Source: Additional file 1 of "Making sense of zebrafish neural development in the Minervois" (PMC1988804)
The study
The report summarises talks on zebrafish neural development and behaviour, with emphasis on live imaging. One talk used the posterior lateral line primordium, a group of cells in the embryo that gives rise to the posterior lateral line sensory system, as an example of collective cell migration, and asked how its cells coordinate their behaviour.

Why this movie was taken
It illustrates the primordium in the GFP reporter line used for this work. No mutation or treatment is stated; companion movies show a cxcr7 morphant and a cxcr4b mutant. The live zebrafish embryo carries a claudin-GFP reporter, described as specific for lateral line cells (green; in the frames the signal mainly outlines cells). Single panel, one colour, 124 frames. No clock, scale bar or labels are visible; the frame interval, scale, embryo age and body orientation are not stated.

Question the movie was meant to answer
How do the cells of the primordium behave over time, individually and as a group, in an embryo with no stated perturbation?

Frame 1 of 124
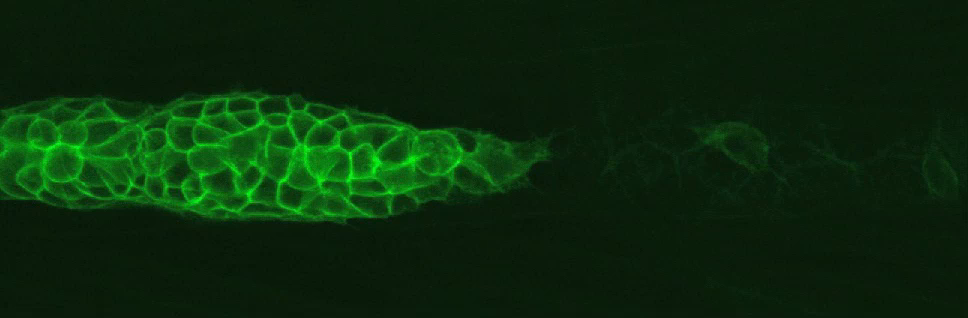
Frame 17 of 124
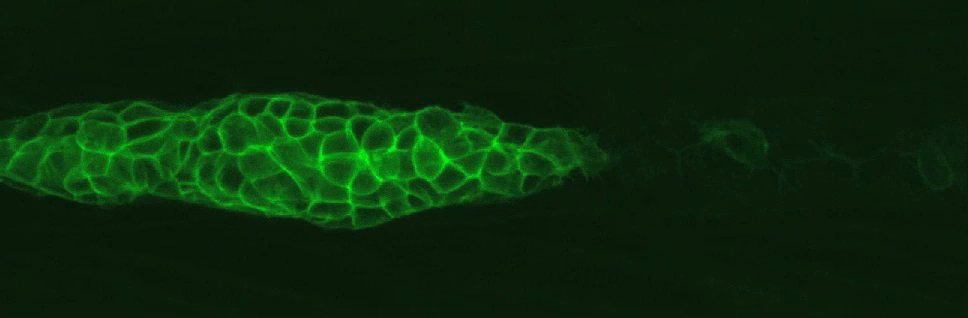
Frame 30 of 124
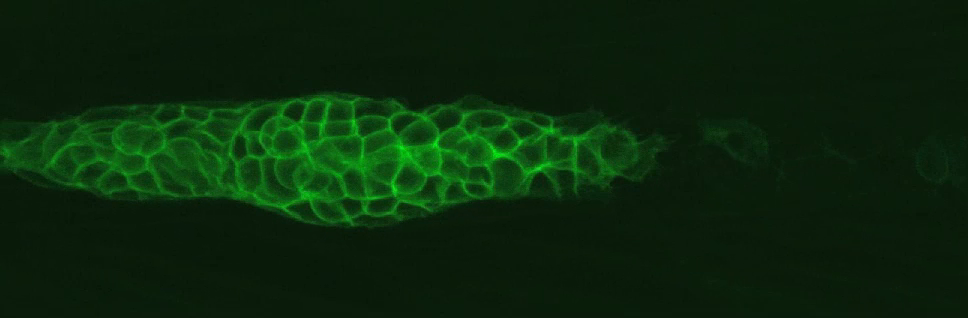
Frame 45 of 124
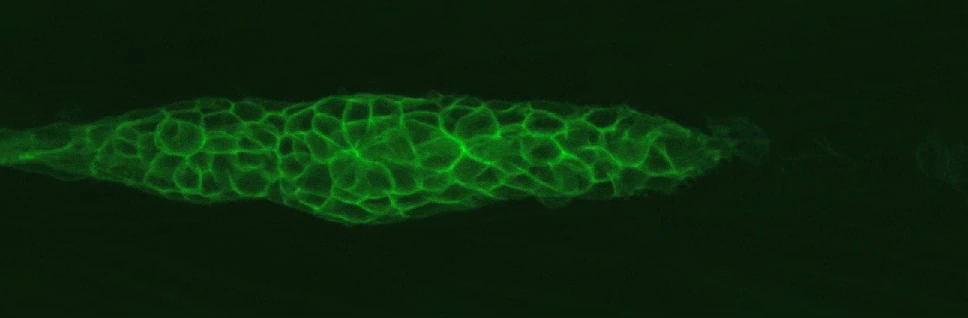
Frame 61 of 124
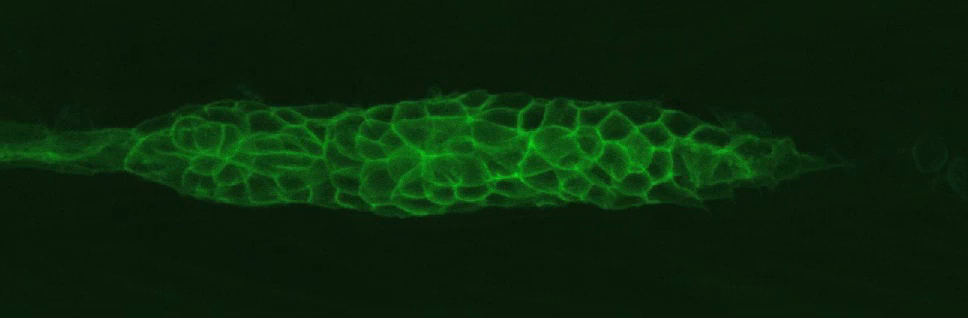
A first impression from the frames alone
The separation site is already marked by narrow, crosswise cells, which give way to an axially stretched bridge. Seen: in about frames 1-25 the waist holds small, closely spaced cells that look flattened along the migration axis. From about frame 45 the cells just behind the waist lengthen along that axis, and by frames 113-124 the waist is a thin bridge of axially narrow cells. The indentation can be followed in one continuous place throughout. Inference: the split probably occurs at a boundary set before the movie starts, and the local load may reverse from compression to tension. The notes describe stretching but not the earlier crosswise shape. An early adhesion or identity boundary could produce the same picture.

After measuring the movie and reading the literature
Future break line is visible before clusters separate
In one migrating group of zebrafish sensory-organ cells, the line where the rear cluster later pulls away is already marked by small cells lying across the direction of travel, but the film does not show that these cells are first squeezed and then stretched.

Tests that could not be run come first. There is one unperturbed embryo, apparently a projection, with no force measurement, and no final bridge cell was traced back individually. Two tests went partly against my earlier reading: local strain at the seam, and whether other gaps look the same.

The primordium carries future organs as a row of cell clusters and drops the rearmost as it travels. The first reader saw the drop site marked from the start by small crosswise cells that later give way to a stretched bridge, and suggested that load reverses from compression to tension.

The early mark is real in this embryo. Frames 1-35 show small crosswise profiles in the waist, with median areas of 174-278 px in frames 1-25 against about 450-840 px in most neighbouring bins. To avoid choosing the site by its look, I carried the outline minimum at frame 65 back by flow; it reaches the same stripe, where edge orientation ranks at the 83rd-97th percentile. A second crosswise patch lies 120 px ahead early on.

The transition needs correction. The outline notch nearly disappears around frame 33, so only the cell seam is continuous. The axial fan is a separate zone behind the seam, already axial in frames 1-25. The seam stays crosswise relative to its surroundings, though weakly later.

The reversal idea is not supported, but not excluded. Crosswise cells lengthen along the axis in frames 1-12 (+0.77 +/- 0.24 px per frame). In frames 26-40 the local value is near zero, and wider centred windows give -0.03 and -0.21, so a mild squeeze is possible. Nor is early extension special to the seam: positions 25 px behind and 125 px ahead extend equally in frames 1-12. Fast extension around the seam is clear in frames 56-100.

The most plausible reading is a border between two rosettes. The seam sits midway between two bright centres in 40 of 40 early frames. However, other gaps between centres are not crosswise, so packing alone does not explain the shape. Overlapping or tilted cells may contribute; superficial cells between protoneuromasts are known.

The cxcr7 morphant shows a briefly similar waist without a stripe; the cxcr4b mutant has none comparable. The source passages do not discuss this, and Figures 4 and 5 do not show it. The nearest paper treats compression and stretch of the whole primordium, and a 3D atlas found inter-organ cells poorly distinct in shape. What remains is an early visible mark of the separation site, of unknown cause, in one embryo.

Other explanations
(a) First reader's load reversal, compression then tension: about 12%. Against: the crosswise cells' own window lengthens in frames 1-12 (+0.77+/-0.24); the shapes belong to adjacent zones. For: frames 26-40, when the crosswise signal is highest, show zero to slightly negative strain (-0.03, -0.21), so a brief squeeze there, or one before frame 1, is not excluded. Strain is not stress; no cut or force test can be run.
(b) Projection, tilt or overlap making profiles look small and crosswise: about 35% as a contributor, not exclusive. For: overlapping outlines; superficial cells between protoneuromasts in PMC7688310. Against: 1 dark crosswise profile was followed by eye over frames 25-59 as it rounded up at the seam. Needs z-stacks.
(c) Adhesion or chemokine-receptor boundary at the seam: about 15%. For: the seam differs from other gaps; Fig. 4 shows cxcr7 confined to trailing and deposited cells. Against: that domain shows no edge at a waist; nothing molecular is imaged here.
(d) Early waist cells leave and others form the bridge: about 30%. The seam is conserved as a tissue location, but 0 final bridge cells were traced back individually.

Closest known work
Nearest: PMC13405218 (opened; preprint PMC12190344 seen in search only). Membrane imaging and PIV show that slowing leading or trailing cells compresses or stretches the primordium and fuses or splits rosettes; its agent model deposits rear cells through easily broken links. Same: speed difference, stretch, cell clustering. Left as new: an early cell-shape mark at the later separation site, in one embryo; the passages read do not describe it.
PMC7274788 (opened): 3D atlas with inter-organ cells lying between rosettes, found not clearly distinct in shape from other followers. This goes against a general special border shape.
PMC7688310 (opened): superficial flat cells, some between protoneuromasts; supports the overlap rival.
PMC10820872 (opened): Mcf2lb loss gives deposition of poorly clustered cells; no strain measurement in the passages read.
PMC12190404 (opened): SoxB1 and stable deposition; nothing on this in the passages read.

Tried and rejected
My first version claimed the seam never shortens and that early extension is concentrated there. A check did not support either: frames 26-40 are zero to slightly negative, and other positions extend as much in frames 1-12; both claims are withdrawn. A general rosette-packing cause predicted crosswise mid-gaps elsewhere; a check did not find them. Width-minimum tracking failed before about frame 61. The by-eye seam was circular for shape, so a back-tracked seam was used. A column-spacing estimate of 3 to 20 to 87 px is unsafe because tracking errors are 4-8 px. Tracing single waist cells to the final bridge was not achieved. The morphant kymograph is a weak negative: tilted, blurrier tissue.

